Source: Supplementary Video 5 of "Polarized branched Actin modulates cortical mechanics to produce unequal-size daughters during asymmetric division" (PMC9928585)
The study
The authors film sensory organ precursor (SOP) cells, which divide into an anterior PIIB and a posterior PIIA daughter of unequal size, in dissected Drosophila pupal nota. They use nanobodies and optogenetics to alter cortical actin and study cell shape.

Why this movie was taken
It is a local light-targeting experiment. The SOP expresses Lifeact-CRY2-mCherry (white, labels actin) and CIB1-GFP-WAVE (not shown) under the Neuralized promoter. Blue light makes CRY2 and CIB1 bind, which is meant to bring WAVE, a regulator of the Arp2/3 complex, to the lit region. The blue circle marks that region (about 3 µm according to the methods, placed in the anterior pole); the words "Blue Light Illumination" label the lit frames. Illumination starts at the second timepoint and is repeated after each 3D stack. Single panel, spinning disk confocal, probably maximum projections. The printed clock runs 00:00 to 07:48 (presumably min:s). Scale bar 5 µm.

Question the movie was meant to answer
Do the cortical Lifeact signal and the cell contour inside the circle change during local illumination, and if so how, compared with the rest of the cell?

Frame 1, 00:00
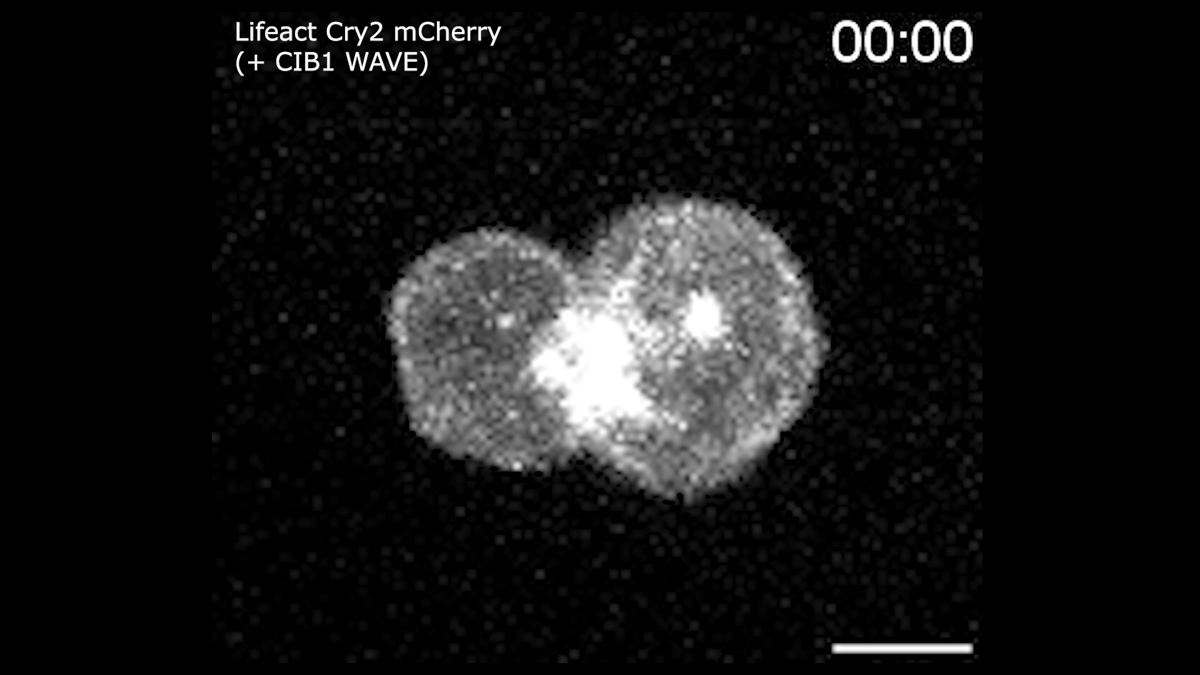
The SOP is completing an asymmetric division: a furrow separates a smaller lobe, presumably the anterior future PIIB, from a larger posterior one, the future PIIA. Beneath each membrane lies a thin actin cortex, where myosin generates tension that resists cytoplasmic pressure. As a dividing cell's furrow closes, its polar cortex must hold or yield to that pressure, so local differences in the actin network can influence daughter shape and size.

Before light, Lifeact outlines both lobes as a modest, fairly even rim, and both poles are smoothly rounded without obvious protrusions. Actin is far more concentrated between the daughters, probably in the contractile ring remnant and the newly forming interface, although saturation and projection hide its structure. A separate bright focus in the posterior daughter could be an actin-rich structure or a reporter aggregate.

The experiment will ask whether the anterior cortex can be changed locally. Lifeact carries CRY2 to existing actin filaments; blue light should make it capture CIB1-WAVE, which activates Arp2/3 to nucleate branched filaments. Because Lifeact is both anchor and readout, and WAVE is not shown, a brighter signal could mean more actin or light-induced CRY2 clustering. This frame is the baseline for anterior signal and contour.

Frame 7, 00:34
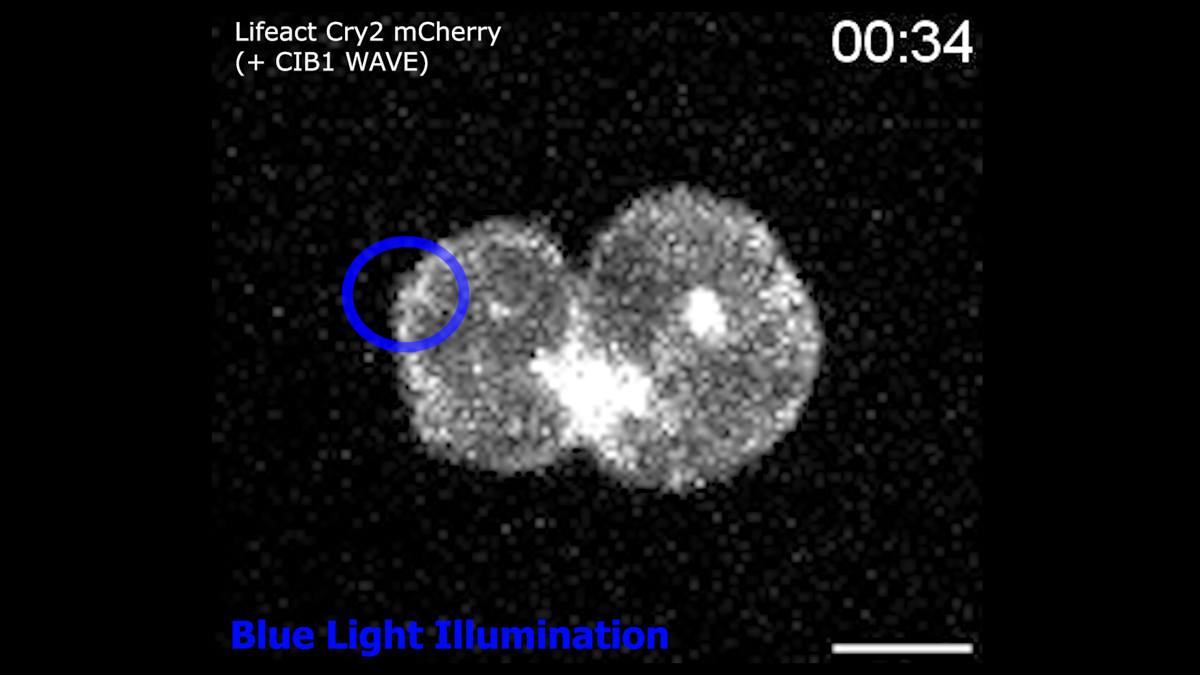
The SOP continues cytokinesis, while its anterior cortex shows no clear response to light yet. The Lifeact-rich mass between the daughters has become more compact and sits toward one side of the division plane. On the opposite side the cleft has sharpened, and a fainter Lifeact line now runs from it to the mass. This fits a constricting ring, or its remnant, drawing in off-centre while a new PIIA-PIIB interface forms behind it, though a projection cannot exclude tilt or redistribution in depth. Both daughters also look somewhat rounder, as expected if cortical tension and pressure are rebalancing.

Illumination begins at about 00:17. By 00:34 the targeted cortex carries a few brighter Lifeact patches, but similar speckles occur outside the circle and the contour has not bulged. CRY2 and CIB1 can bind within seconds in other systems, so WAVE may already be arriving unseen; building enough Arp2/3-branched actin to alter the cortex probably takes longer.

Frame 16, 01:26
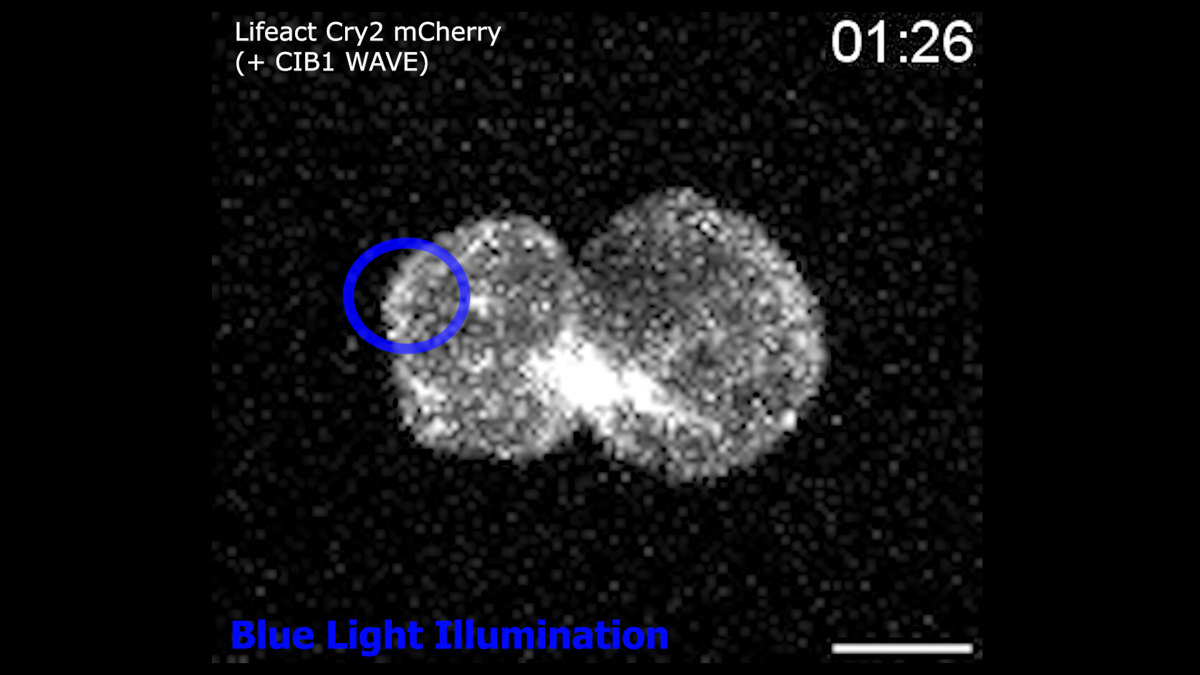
The future PIIB's anterior side is now moving outward, most where it is lit. Since 00:52 the edge inside the circle has advanced by about 0.3-0.4 µm, forming a slight shoulder; PIIB's unlit flanks have each advanced by about 0.2 µm and PIIA's posterior pole hardly at all. Lifeact there gathered into a brighter rim around 01:09-01:18 but is again speckled at 01:26, so lasting enrichment is not established. Arp2/3-branched actin could push the membrane directly, or weaken local contractility so that cytoplasmic pressure bulges it. Ordinary shape change during cytokinesis is as likely, because PIIA's unlit flank on the side of the Lifeact mass draws in by a similar 0.3 µm.

The cleft on that side has deepened, so ingression continues. In the future PIIA, Lifeact beside the opposite cleft has been fading since about 00:45, from brighter than PIIB's cytoplasm to about half of it. The bright focus persisted until 01:00, thinned into a strand reaching toward the mass, then vanished, while a second streak extended from the mass. Such rapid remodelling favours a dynamic actin structure, perhaps a bundle or protrusion, over a stable reporter aggregate, although movement in depth could contribute.

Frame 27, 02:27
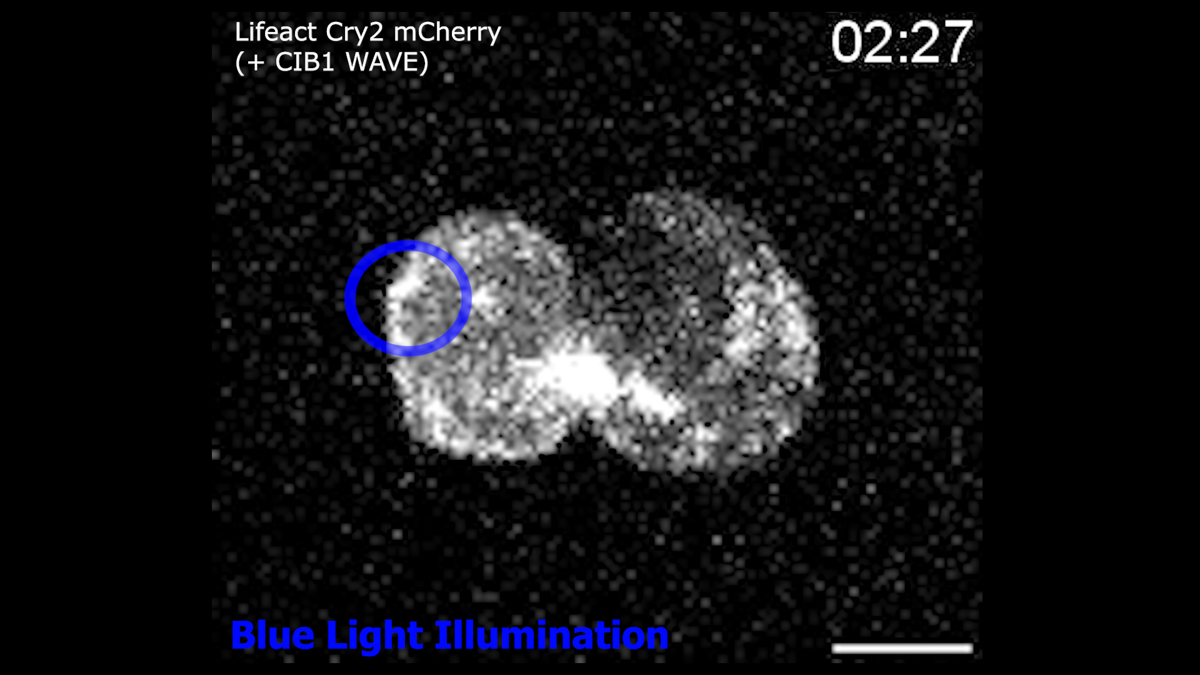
The future PIIB's lit cortex now carries slightly more Lifeact, but it has not pushed out much further. Its rim inside the circle became more continuous by about 02:01, and by 02:27 it holds a distinct bright patch, yet averaged over the circle it is only about 10% brighter than PIIB's interior. The edge has stayed within roughly 0.1-0.2 µm of its 01:26 position, so the earlier shoulder has not grown into a bulge. WAVE-Arp2/3 may be adding actin before any lasting shape change, though CRY2 clustering could also produce the patch.

The unlit future PIIA is remodelling too, so not all enrichment can be credited to local light. From about 01:44, Lifeact builds into a broad patch just inside its posterior pole; unlit SOPs in this study also enrich actin at that pole (Supplementary Video 1). PIIA's side facing PIIB keeps dimming, until the membrane by the cleft is hardly visible. This suggests cortical actin redistributing or turning over, or that part of the cell leaving the imaged depth; a re-forming nucleus that excludes Lifeact might explain the dark interior, but not the faded edge. PIIA's flank on the mass side has drawn in by a further 0.3-0.4 µm. The streak from the central mass has shortened into a thick rod, nearly separate by 02:27, consistent with an actin bundle contracting or disassembling.

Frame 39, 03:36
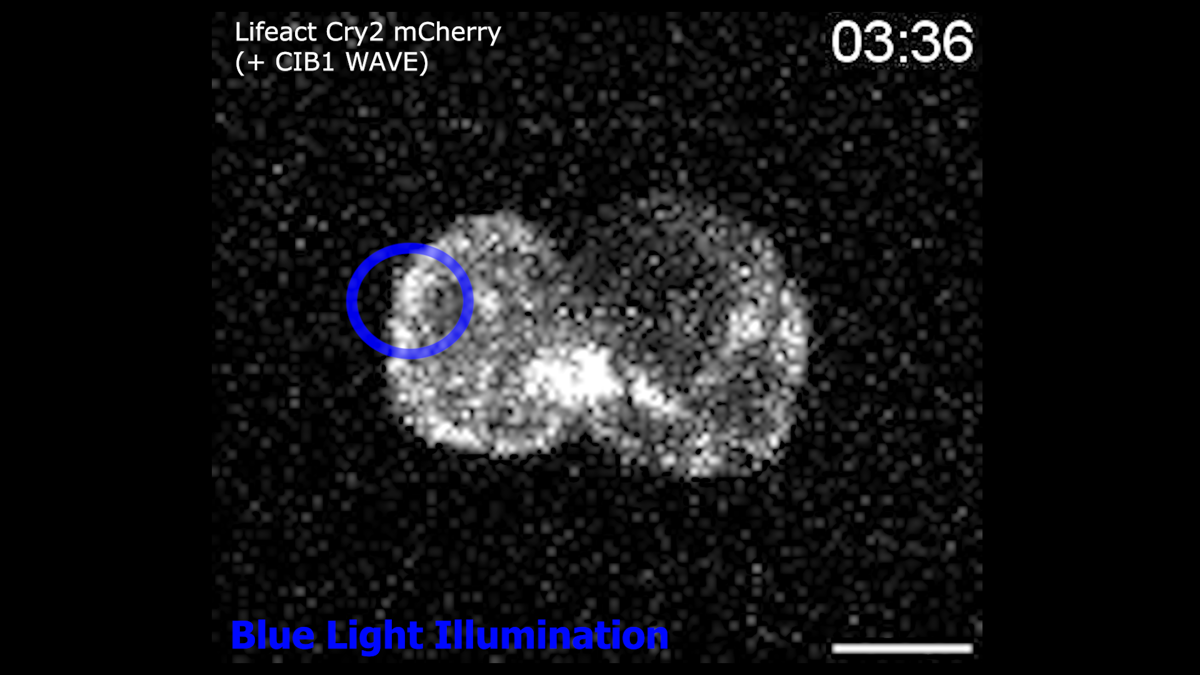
The lit PIIB cortex now appears to build a more continuous actin layer, and its contour flattens instead of bulging. Lifeact, patchy at 02:27, forms a nearly unbroken arc inside the circle by 03:10, about 1.3 times as bright as PIIB's interior; a broader band remains at 03:36, with dimmer cytoplasm behind it. The part of this edge farther from the mass side has drawn back about 0.3 µm, but the unlit rim just beyond the circle draws back as much, while PIIB's unlit corner on the mass side moves outward by about 0.2 µm. This weakens my earlier suggestion of a sustained push or yielding. Arp2/3-branched actin may instead be thickening or stiffening the cortex, so pressure displaces neighbouring membrane, but a small rotation of PIIB would move the same three regions this way. CRY2 clustering still cannot be excluded.

Lifeact brightens almost as much along PIIB's unlit mass-side flank, so the enrichment is not exclusive to the circle, while its rim facing the opposite cleft fades. PIIA's posterior pole draws in by about 0.3 µm. PIIA's rod thins but persists, indicating slower disassembly than its near-separation suggested.

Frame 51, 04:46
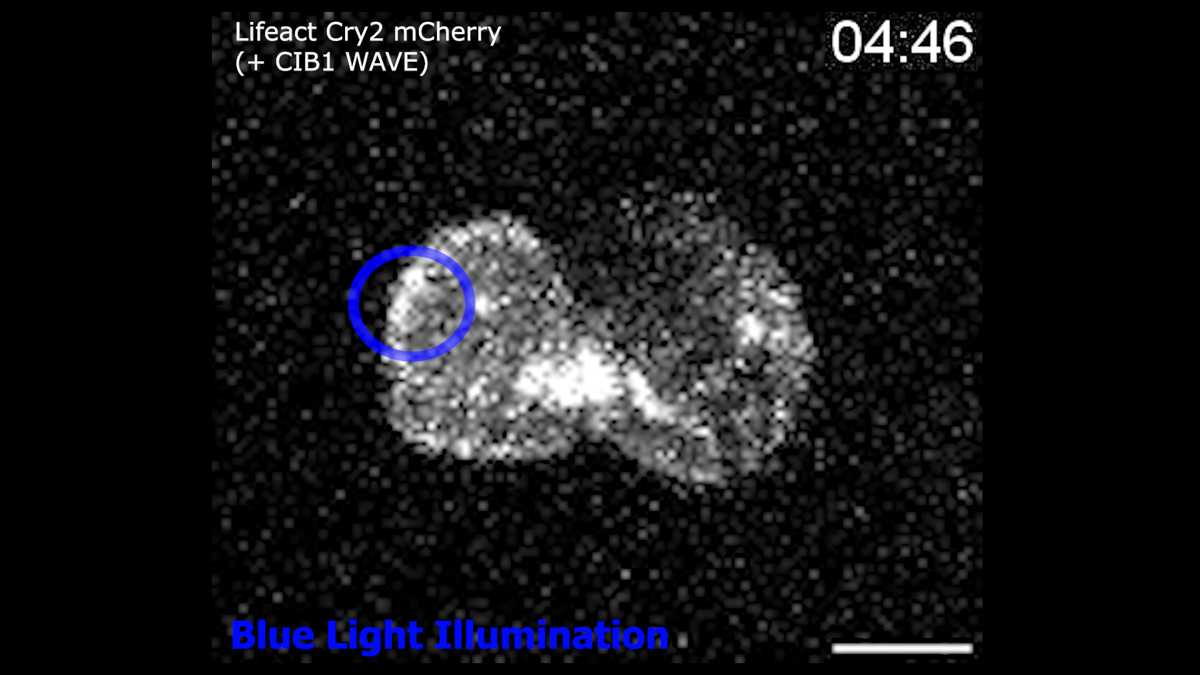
The lit PIIB cortex is now holding its Lifeact enrichment rather than flickering. The arc inside the circle stays PIIB's brightest rim throughout this interval, about 1.3 times its interior. The band along PIIB's unlit mass-side flank dims only slightly by 04:46, whereas the unlit corner between it and the circle fades clearly. The response is therefore becoming somewhat more selective for the lit region, as expected if WAVE keeps Arp2/3 nucleating branched filaments there; CRY2 clustering could look the same. The lit contour stays flat and slightly oblique, with no bulge, while the dimming unlit corner moves outward by about 0.3 µm. A denser lit network may be resisting pressure that displaces its weaker neighbour, or its polymerisation may be balanced by turnover.

PIIB's rim facing the opposite cleft brightens again from about 04:20, so its earlier fading was temporary. PIIA's opposing side stays faint, while Lifeact persists at a focus near its posterior pole. PIIA's mass-side flank also pushes outward by about 0.3 µm, so unlit regions change shape more than the lit one. The rod persists and by 04:46 appears to rejoin the central mass, which favours a maintained actin bundle over steady disassembly, although overlap in projection could explain the contact.

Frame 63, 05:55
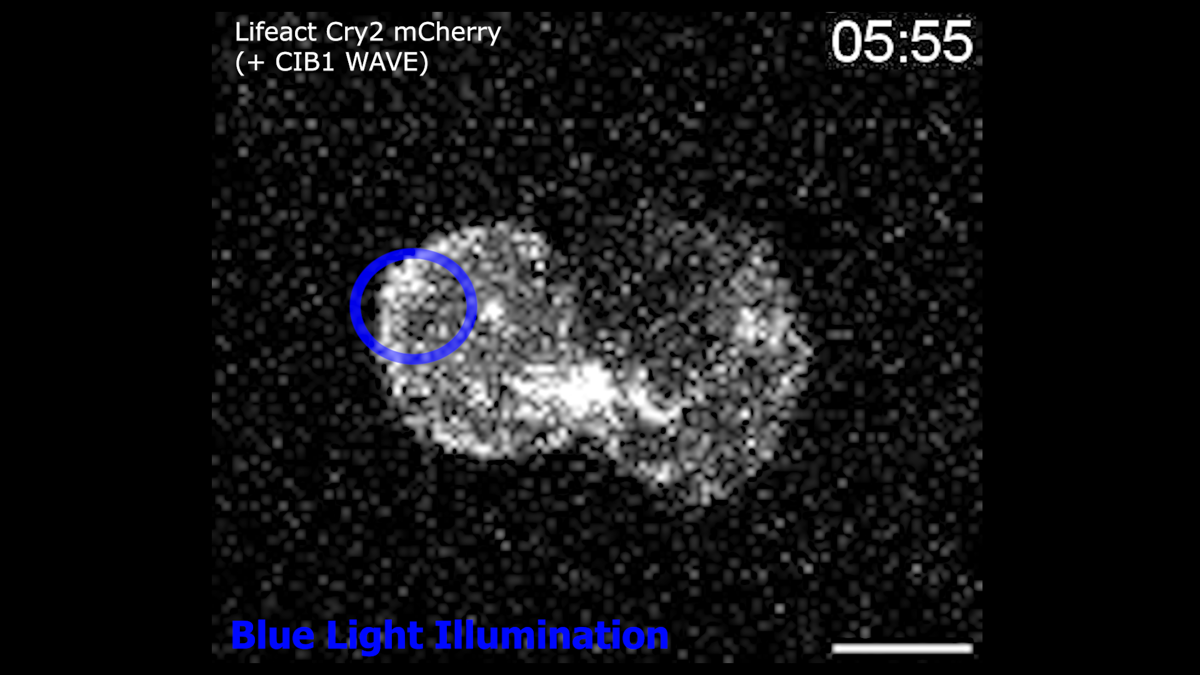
PIIB's lit cortex is moving outward again, this time while it carries more Lifeact. From about 04:54 the membrane inside the circle advances gradually, by some 0.3-0.4 µm at 05:55, turning the flat edge into a rounded shoulder. PIIB's unlit corner on the mass side draws inward by a similar amount. Sustained Arp2/3 branching could be pushing the membrane, or loosening contractility so that pressure expands it, but rotation of PIIB could produce the same opposite displacements. The shoulder is also not the largest change: PIIA's unlit mass-side flank bulges out by about 0.6 µm, and its posterior pole recedes by about 0.3 µm. The daughters of an unlit SOP also bulge and blunt at several places minutes after ingression (Supplementary Video 1), so the shoulder need not be a response to light.

The enriched arc lasts until 05:46, then looks broader and more speckled at 05:55; a single such frame does not establish that the network is dispersing. PIIB's unlit mass-side rim stays visible throughout, but the lit rim exceeds it by about 40%, so the response is graded rather than exclusive. An interior Lifeact focus beside the circle also persists, perhaps an actin structure or CRY2 cluster. PIIA's rod remains, again favouring a maintained bundle.

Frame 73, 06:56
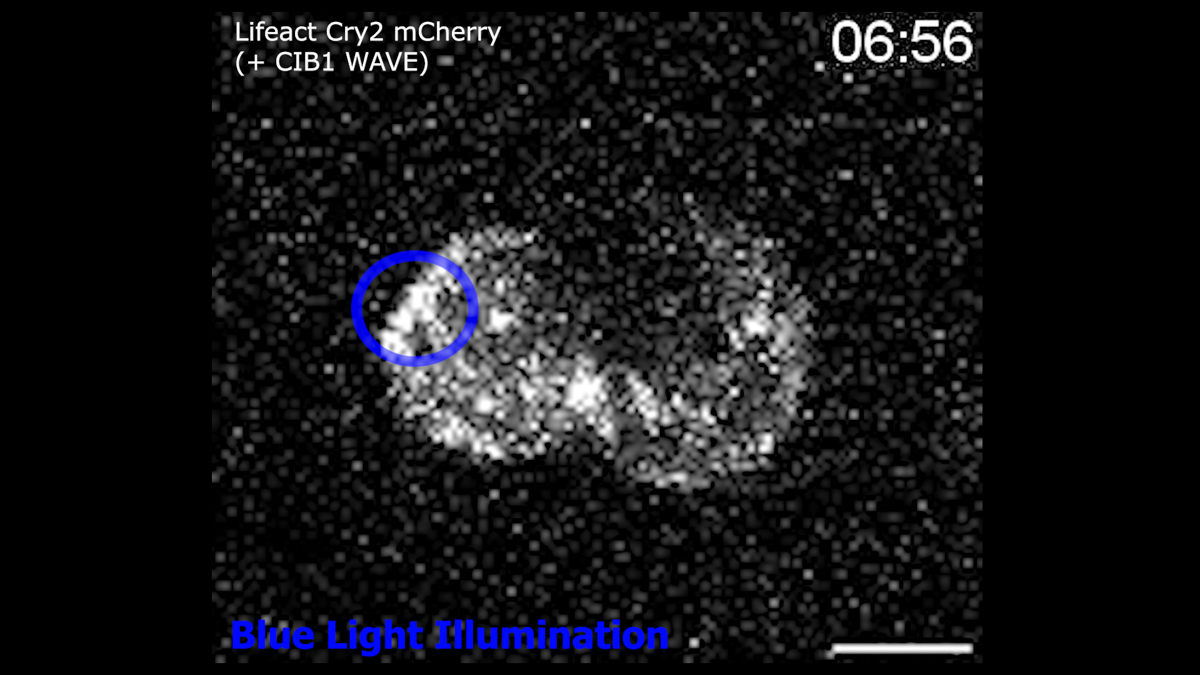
The future PIIB's lit cortex reverses its outward movement and flattens inward while its Lifeact becomes stronger. The speckled layer reassembles into an arc by 06:12-06:21, becomes a bright band by 06:38, and is a thick patch at 06:56, about 1.6 times as bright as PIIB's interior. The membrane in the part of the circle away from the mass side withdraws by roughly 0.8 µm, most clearly after 06:38, while its other end barely moves, leaving an oblique facet. The shoulder at 05:55 was therefore transient. WAVE and Arp2/3 may be building a denser, stiffer cortex that resists curving and so flattens the pole. Raised contractile tension would also pull it in, but other movies of this study link more branched actin at a pole with a larger daughter there. CRY2 clustering could explain the signal but not readily the withdrawal. The unlit rim beyond the circle draws in by about 0.4 µm and dims, and PIIB's interior focus shifts about 0.5 µm away from the circle, so rotation or movement in depth probably contributes.

PIIB's unlit mass-side rim also stays visible, but is weaker than the lit patch. The central mass shrinks by about a third and PIIA's rod looks fainter, suggesting actin disassembly, with bleaching or depth possible. PIIA's mass-side flank draws back by about 0.5 µm and rounds, so shape change is not confined to the lit region.

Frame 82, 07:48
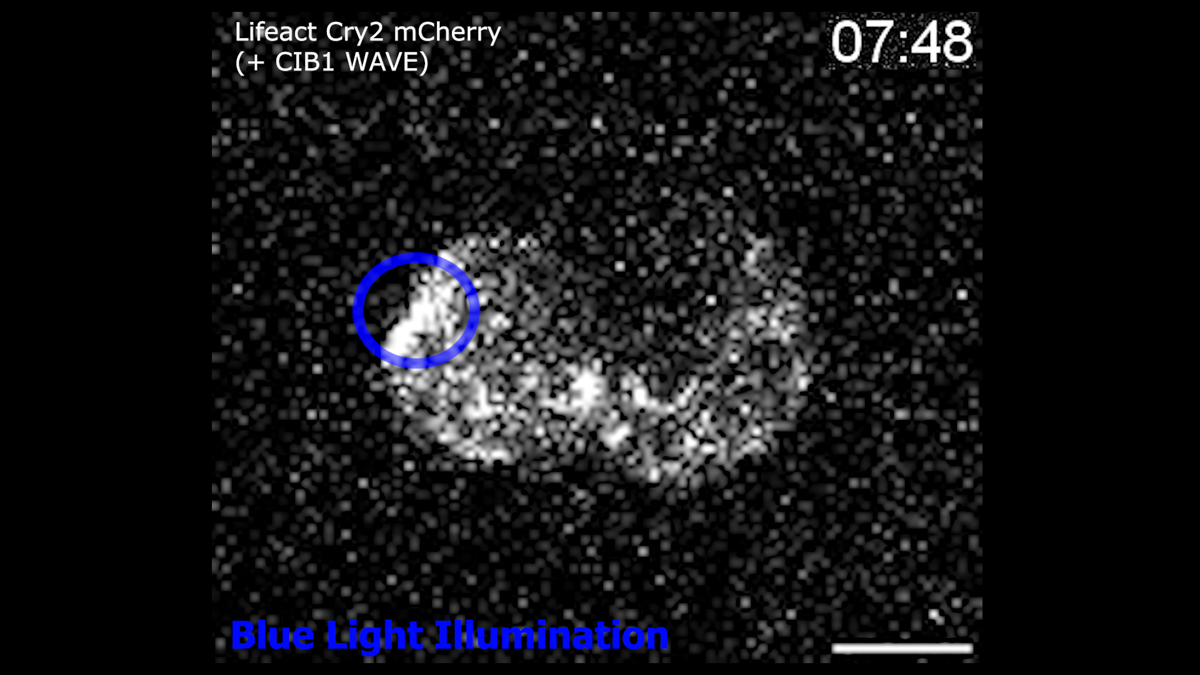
The future PIIB now sustains a dense actin accumulation at its lit cortex, with an inward flattening. By 07:04-07:13 the 06:56 patch has become a continuous band; by 07:30 it is thicker and reaches into the cytoplasm, and it stays PIIB's brightest cortex through 07:48. The oblique facet deepens by a further 0.4-0.5 µm until 07:30, then holds, with no renewed bulge. Branched actin assembled by WAVE-Arp2/3 is the likely basis, and a thicker, stiffer cortex would resist being curved by cytoplasmic pressure. Stiffness and tension were not measured, however, and CRY2 clustering could add to the signal.

PIIB's unlit mass-side rim remains visible but weaker, and PIIA's posterior cortex only flickers, so the strong Lifeact gain is local. The change of contour is less so: PIIB's unlit rim next to the circle draws in by another 0.3 µm, and PIIB's side facing PIIA fades as PIIA's did, so loss of this region from the imaged depth may exaggerate the withdrawal. The central mass keeps shrinking and is a small compact focus from 07:13; it may be a ring remnant. Overall, the lit cortex gains Lifeact and, after transient shoulders, flattens. Without a dark or CIB1-only control, this one cell cannot prove WAVE caused it.

